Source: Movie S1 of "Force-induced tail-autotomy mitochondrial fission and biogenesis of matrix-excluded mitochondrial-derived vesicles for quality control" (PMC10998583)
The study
The authors film mitochondria in living cultured mammalian cells to examine how they change shape and divide, and use a light-controlled motor-recruitment tool in other experiments to test what mechanical pulling force does to them.

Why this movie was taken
It is part of the basic description of spontaneous mitochondrial behaviour, with no drug and no optogenetic stimulation. COS-7 cells were transfected with tdTomato-Omp25, a red fluorescent protein anchored to the outer mitochondrial membrane, shown here in greyscale, so bright objects are labelled mitochondria. There is a single panel. According to the methods, mitochondria were imaged by epifluorescence with a 100x oil objective. The printed clock runs from 0 to 120 s over about 62 frames, so roughly 2 s per frame. Scale bar 10 µm. Orange and green arrows, where they appear, were added by the authors to mark events they sorted into two categories; they are not part of the fluorescence signal.

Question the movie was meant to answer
In unstimulated cells, how do individual mitochondria change in shape, position and connection to one another over two minutes, and do any changes differ in kind?

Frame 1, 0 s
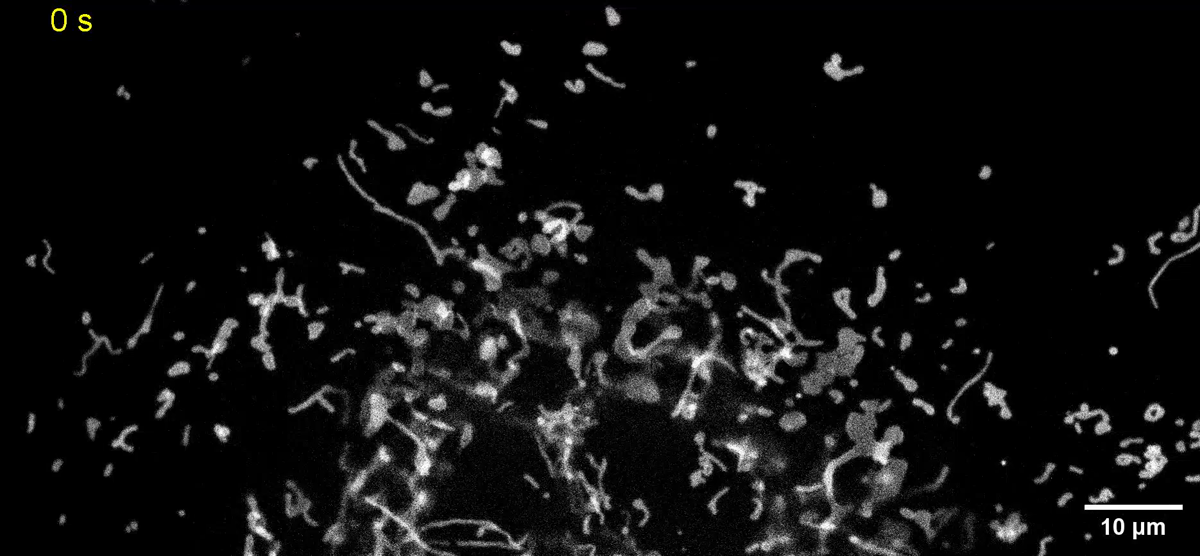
These COS-7 mitochondria form a population that is continually remodelled. In mammalian cells generally, kinesin and dynein pull mitochondria along microtubules, mitofusins and OPA1 fuse them, and Drp1 assembles on the outer membrane, often where ER or actin has already narrowed the tubule, and constricts it until it divides. Motor pulling can also draw thin tubules out of a mitochondrion, so a narrow neck could reflect constriction or tension. tdTomato-Omp25 marks only the outer membrane, so the movie can show shape, movement and separation, but not which machinery acts or whether the matrix stays continuous. With no drug or light stimulus, it asks what the organelles do on their own and whether their shape changes fall into distinct kinds.

At the start, the mitochondria are crowded and overlapping around dark areas that are probably nuclei or thick cell body, and sparse in the thin periphery, where each can be followed. Many peripheral ones are short rods, dots, hooks or rings, beside a few long, slender tubules and branched forms; others nearer the centre are broad and swollen-looking. This fragmented, mixed state may partly reflect Omp25 overexpression, which can cluster mitochondria. One frame cannot show whether any neck is dividing, stretching or stable.

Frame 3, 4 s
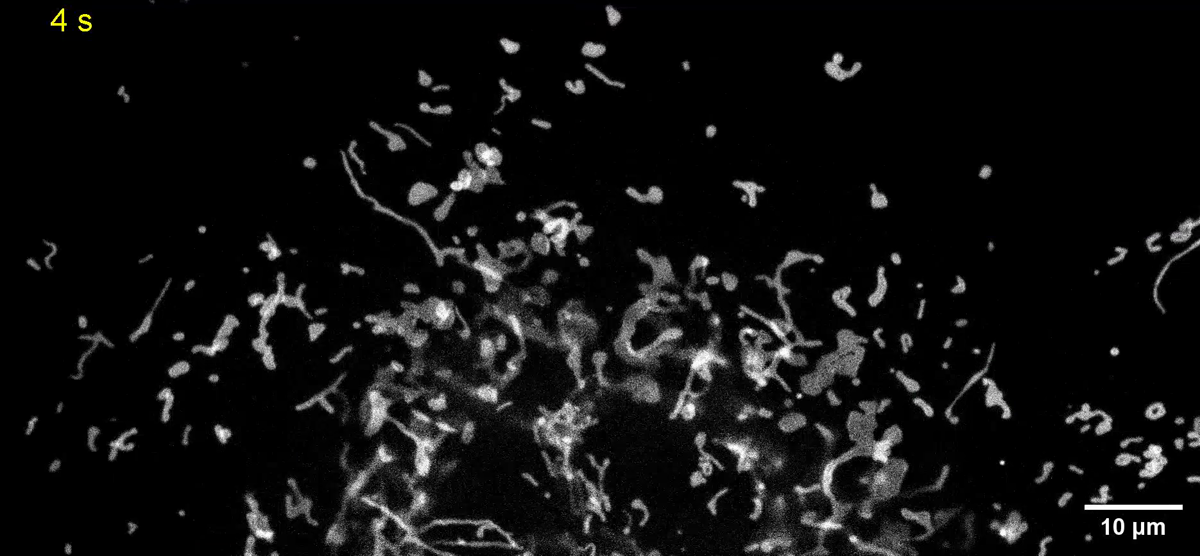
Within four seconds the mitochondria mostly bend and shift in place rather than reorganise, and the mobile ones are mainly peripheral. A knobbed mitochondrion at the sparse outer edge curls into an open U, and a long tubule at the far side of the field relaxes from a kinked end into a smooth arc. A slender tubule among the peripheral rods straightens and advances its tip slightly. Such fast local bending probably reflects motors pulling on parts of an organelle, plus membrane elasticity and cytoplasmic jostling, but neither motors nor tracks are labelled.

On the opposite flank, a thin branched mitochondrion and its tapering neighbour, which looked almost continuous at the start, now have a clearer gap, and a small body lies apart from the branch's tip. This could be separation, or merely neighbours moving apart or out of focus, so I would not call it fission. The broad perinuclear mitochondria and large hooked form barely change, perhaps because they are more crowded or tethered.

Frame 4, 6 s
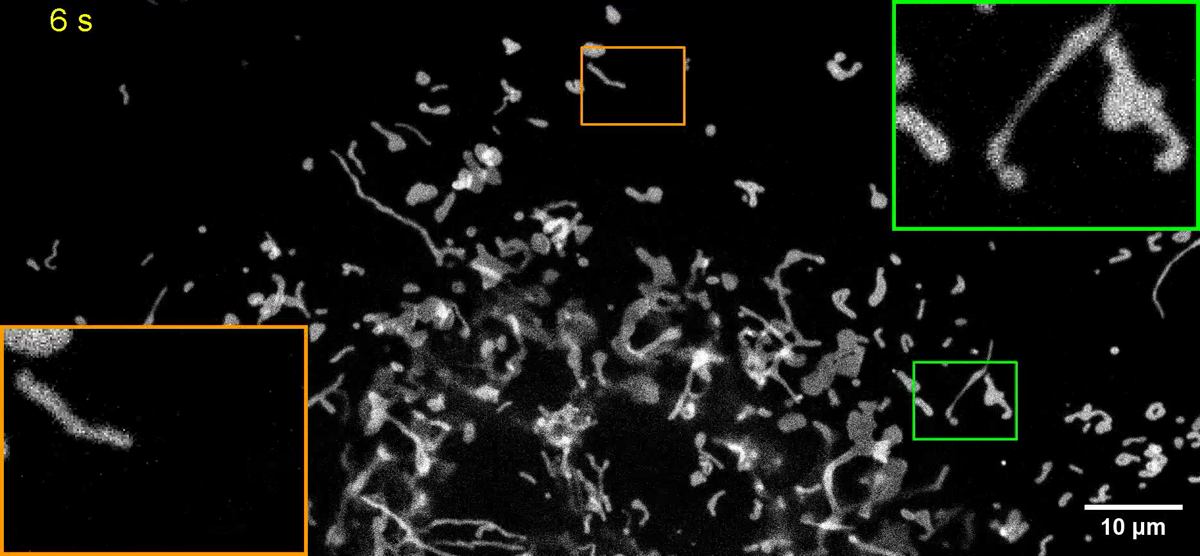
Over these two seconds the mitochondria remodel only locally, and I see no division. The clearest change is in a swollen mitochondrion near the cell body: its blunt upper lobe draws out into a tapering arm that reaches the shaft of a slender neighbour, probably because a motor or tether pulled on it. Whether the two now touch, overlap or share a membrane is unresolved.

The magnified views also show how two slender mitochondria are built before any larger change. The one at the outer edge, beside a rounded neighbour, is a gently bent rod of fairly even width with no obvious constriction.

The one the arm reaches is uneven. A long, thin, dim shaft joins a wider upper part to an elbow, and a narrow neck sets off a terminal bulb. The dimness probably reflects less labelled outer membrane across a thinner tube. A long thin shaft could arise if motors or tethers stretched the organelle, whereas Drp1 constriction is usually confined to a short site, so the neck by the bulb is the better candidate for that. Shape alone cannot decide between them.

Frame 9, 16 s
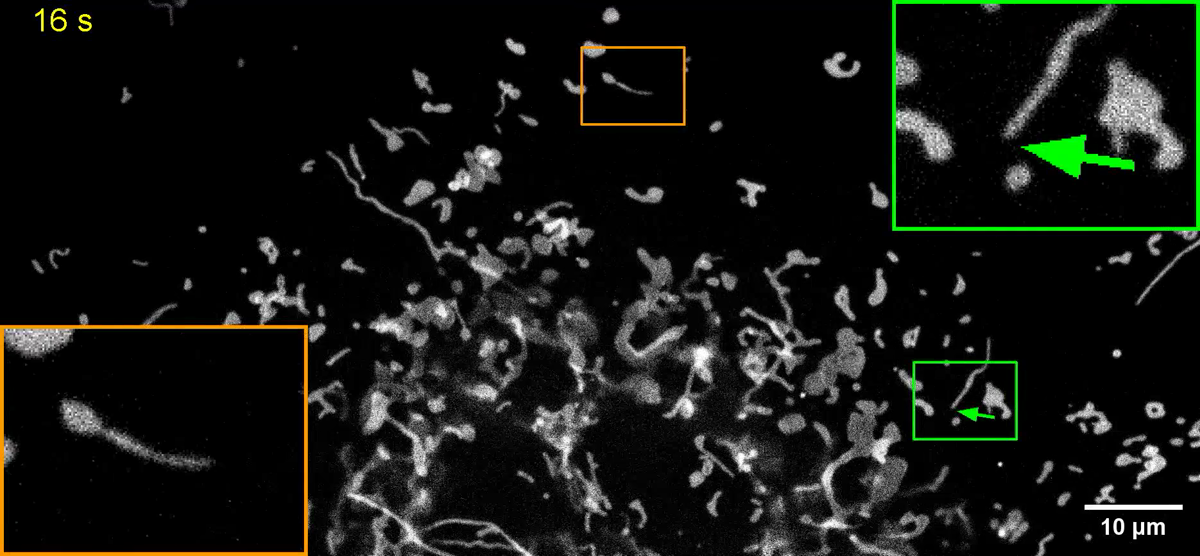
One mitochondrion divides, while another stretches without dividing. Near the cell body, the slender mitochondrion keeps its bulb through 14 s, then by 16 s the bulb is a separate sphere about 1 µm away. The break is at the pre-existing neck, not along the long thin shaft, which favours local constriction, probably by Drp1, though neither Drp1 nor ER is labelled. The bulb hardly moves while the shaft's cut end draws back, and the shaft shortens, thickens and bows near its upper end, so some tension was probably released too. Just before, by 14 s, the swollen neighbour pulled back the thin arm that had reached the shaft's upper part. Such a brief link, made and withdrawn within about 10 s, is more likely a passing contact than a stable connection, though short-lived fusion cannot be excluded.

At the outer edge, the even rod becomes a tadpole. Its tip advances roughly 3–4 µm in 8 s, a speed plausible for microtubule motors, and outruns a rear that gathers into a bulb; by 16 s it shortens slightly, as if elastic. Pulling at the tip probably thins it, yet it remains intact.

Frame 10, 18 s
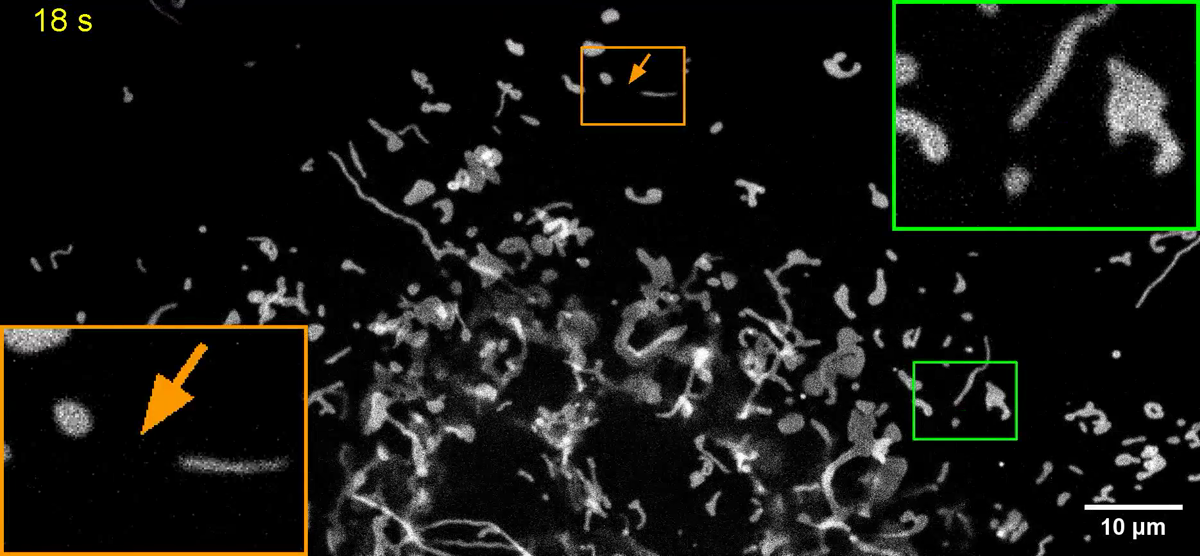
The stretched mitochondrion at the outer edge now divides, and in a different manner from the one near the cell body. Its bulb, drawn out toward the tail at 16 s, rounds up and recoils slightly, while the tail becomes a separate rod that runs about 2.5 µm outward, leaving a gap of nearly 3 µm. Both ends of the tail move about equally far, so the break was probably close to the bulb. More than 1 µm/s is fast but possible for microtubule motors, perhaps helped by stored tension. Thinning, rupture and rapid flight suggest that pulling drove this division, although brief Drp1 constriction between frames is possible, and a thread too dim to detect cannot be excluded.

The earlier daughters, by contrast, stay close together after their break. On the far side, a ring-like mitochondrion and its C-shaped neighbour become bridged by a thin tubule of about 2 µm, probably sent out by the ring, without either dividing, so such drawing-out does not always sever the organelle.

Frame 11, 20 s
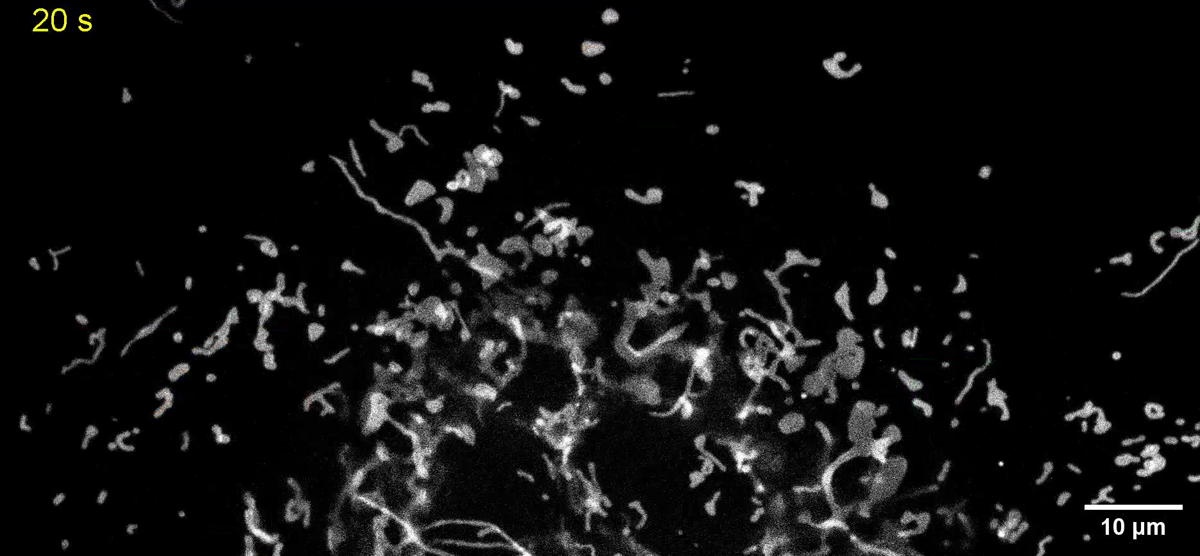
The freed tail at the outer edge is now being transported as an independent mitochondrion. It moves about another 1.8 µm outward in 2 s at an almost unchanged length of roughly 3.5 µm, while the rounded daughter barely moves and the gap widens to nearly 5 µm. Elastic recoil after a break should die away quickly, so continued travel near 1 µm/s favours microtubule motors hauling the tail, probably the same pull that stretched the parent. It also makes a lasting hidden thread less likely. The slender shaft near the cell body shows no comparable departure, so the two divisions still differ in what follows.

At the far side, a long tubule redirects only its free end: the tip swings about 2 µm into a sharp bend and lengthens slightly while the shaft behind stays put. Motors may have moved the tip onto a crossing microtubule, though tracks are unlabelled. It stays intact, so local pulling and bending need not divide a mitochondrion.

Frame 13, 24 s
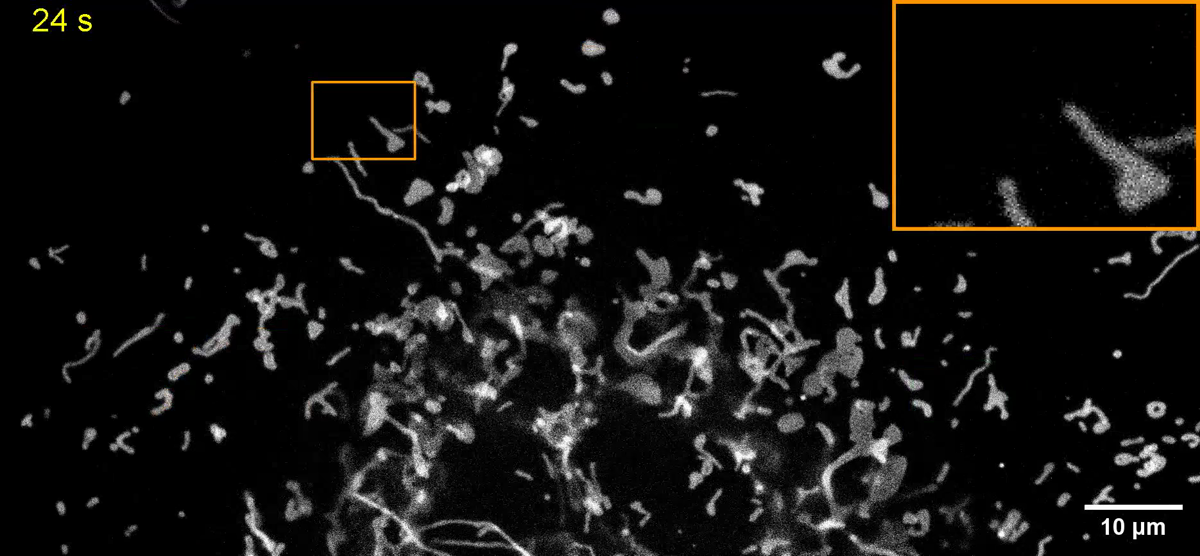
The freed tail at the outer edge is still being transported, now about 9 µm from its rounded sister. It covers another 4 µm or so in 4 s without clear shortening. Sustained travel near 1 µm/s, well after recoil should have faded, strengthens the case for microtubule motors and for complete separation.

Between the outer edge and the cell body, the newly magnified mitochondrion is still intact: a broad, triangular body tapers smoothly into a narrow arm that straightens slightly. This resembles the tadpole before it divided and could reflect pulling on the arm, but there is no local pinch. A thinner, dimmer tubule meets or crosses its shoulder; membrane continuity is unresolved.

Nearby, a small rounded mitochondrion becomes a tadpole between 22 and 24 s. It shoots out a thin process almost 2 µm long toward a larger neighbour that already carries a long tubule of its own, and the tip stops just under 1 µm short. A single motor-driven tubulation event would look like this, and I see neither contact nor division.

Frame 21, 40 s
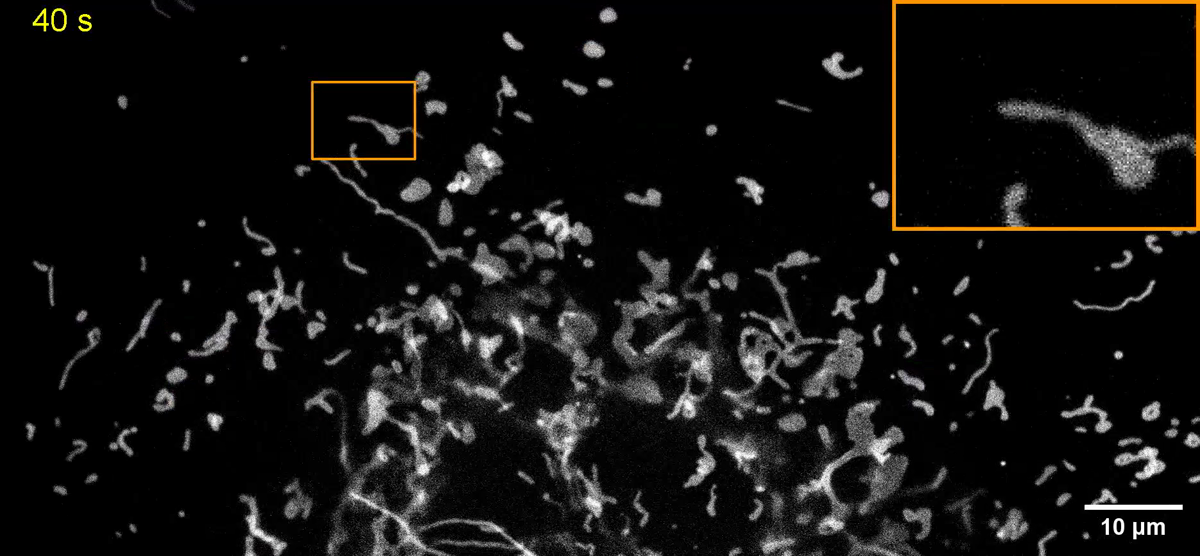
The boxed mitochondrion is being stretched but has not divided. Its arm tip moves about 2 µm outward, over half of it by 30 s, and the arm then alternately kinks and straightens. By 40 s the broad body is also drawn into a taper toward the arm. This suggests intermittent pulling, probably by motors, shared along a deformable membrane. There is still no persistent pinch, and the thin tubule still meets its shoulder, perhaps as an anchor.

The freed tail at the outer edge runs on until about 34 s, then nearly stops, more than 15 µm from its sister: motor-like run and pause. The far-side long tubule now travels as a whole, roughly toward the cell centre. Between 38 and 40 s its leading end backs up while its rear stays put, and its smooth arc buckles into waves, as opposing forces or sudden loss of tension would cause.

The rounded mitochondrion near the boxed one largely withdraws its process by 26 s and becomes compact again by 28 s, never having bridged to its neighbour. Tubulation here was brief and elastic, with no fusion.

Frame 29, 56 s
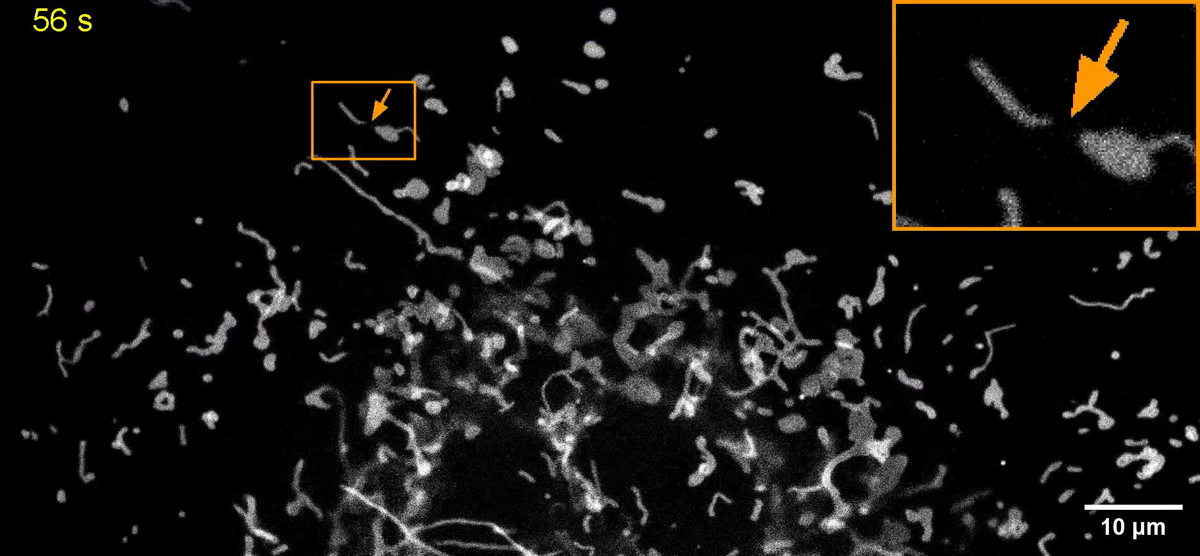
The boxed mitochondrion now divides after prolonged stretching. Its arm tip creeps outward again, about 1.5 µm between 40 and 50 s, while the broad body, still touching or crossed by the thin tubule, stays put. The arm beside the body thins and dims over a stretch of membrane, rather than at one sharp pinch, and holds until 54 s. By 56 s it has parted there, leaving a 3–4 µm bent rod, a blunter body and a gap of about 1 µm. This repeats the tadpole-like division at the outer edge and supports pulling against a stationary body. Drp1 could still have made the final cut at the thinned site, which the marker cannot show.

The earlier freed tail folds into a hook at 46–50 s, then straightens, runs on about 6 µm by 54 s, near 1.5 µm/s, and bends again farther out by 56 s, perhaps after motors changed tracks. The far-side tubule hooks, straightens and buckles without dividing.

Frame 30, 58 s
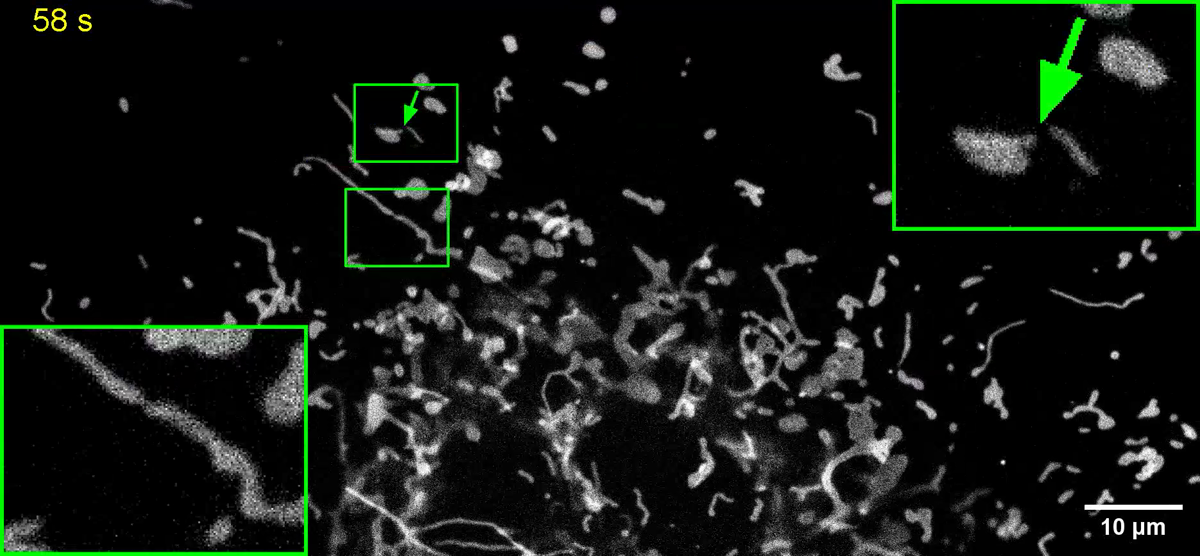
The broad body left by the previous break now parts from its other thin process, apparently a second division of the same mitochondrion, but of a different kind. At 56 s this tubule arches from the body's shoulder. By 58 s it is a straight rod just over 2 µm long, about 0.5 µm from a small stub on the body. The stub suggests they shared membrane, so my earlier picture of a tubule merely crossing is less likely. The arch just beforehand argues against strong tension, and both daughters stay close. That favours a local cut, probably by Drp1, although loss of an overlapping contact is possible and Drp1 is unlabelled.

The arm freed at 56 s, by contrast, moves about 1 µm farther outward, as continued motor pulling would predict. The newly magnified long tubule is intact but uneven in width, with a bent end and a slight, short narrowing about midway that could be an early constriction. The far-side tubule advances and partly straightens, again without dividing.

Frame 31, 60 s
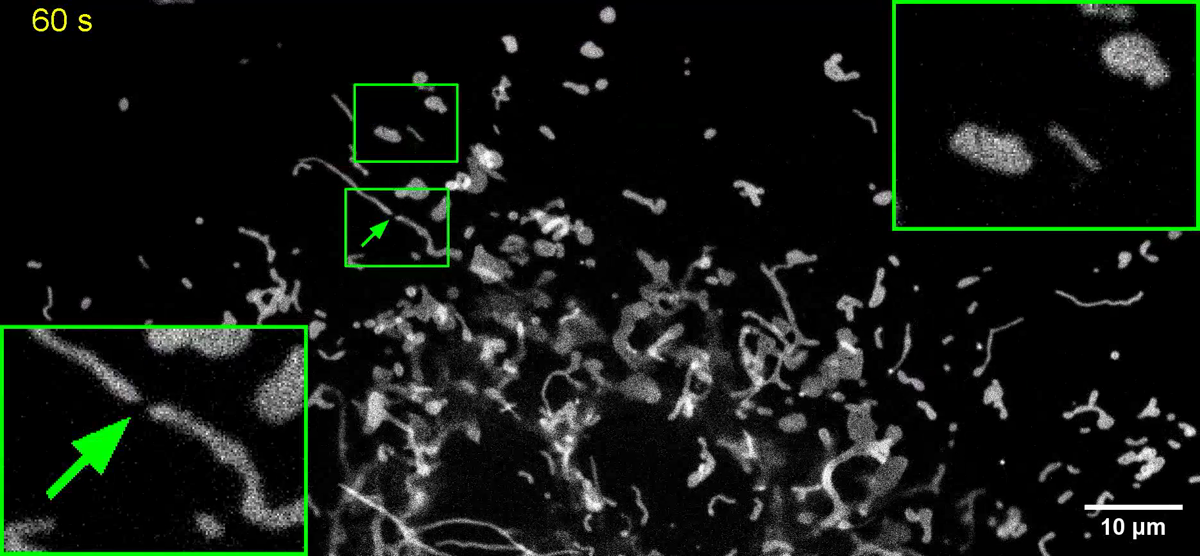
The long, slender mitochondrion beside the cell body now divides by a local cut, exactly at the slight, short narrowing present at 58 s. The tubule was continuous then; by 60 s two tapered ends face each other across about 0.5 µm. Both daughters remain long and almost in line, and neither runs off. The inner one bows slightly, so little tension seems to have been stored. A cut in mid-tubule at a spot already narrowed, without drawing-out, fits Drp1 constriction, probably at an ER contact, though neither is labelled.

The broad body from the previous division has absorbed its stub and become a smooth oval, while its thin daughter barely moves. This supports shared membrane retracting after the cut. On the far flank, the tubule above the branched mitochondrion parts from it again. The two were separate for at least half a minute before they met end to end at 58 s, so this is a passing contact, not a division.

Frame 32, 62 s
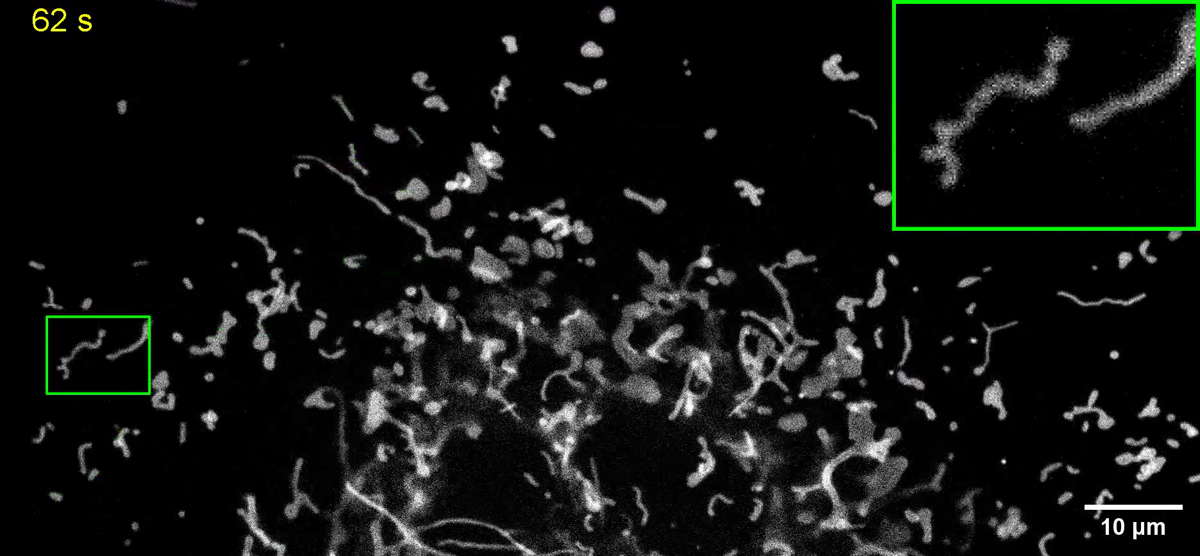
The system shows no new definite division over these two seconds, and the latest cut looks lasting. The two halves of the slender tubule near the cell body stay separate and almost in line, without either running off, and their gap opens to about 1 µm, which fits a local cut under little tension.

On the far flank, the branched mitochondrion's tip, tapered at 60 s, rounds into a small knob while the gap to the tubule above persists. The two had only met briefly, so this rounding is more likely the arm relaxing after contact than membrane resealing after fission. A bulb still hangs from its other side by a narrow neck.

At the edge of that flank, a small S-shaped mitochondrion becomes an inverted T, probably because motors drew out part of its bend.

The two newly magnified mitochondria, a wavy tubule with a folded or forked end and a smoother neighbour, are intact and apart; this site was hidden at 60 s, so their recent change is unknown.

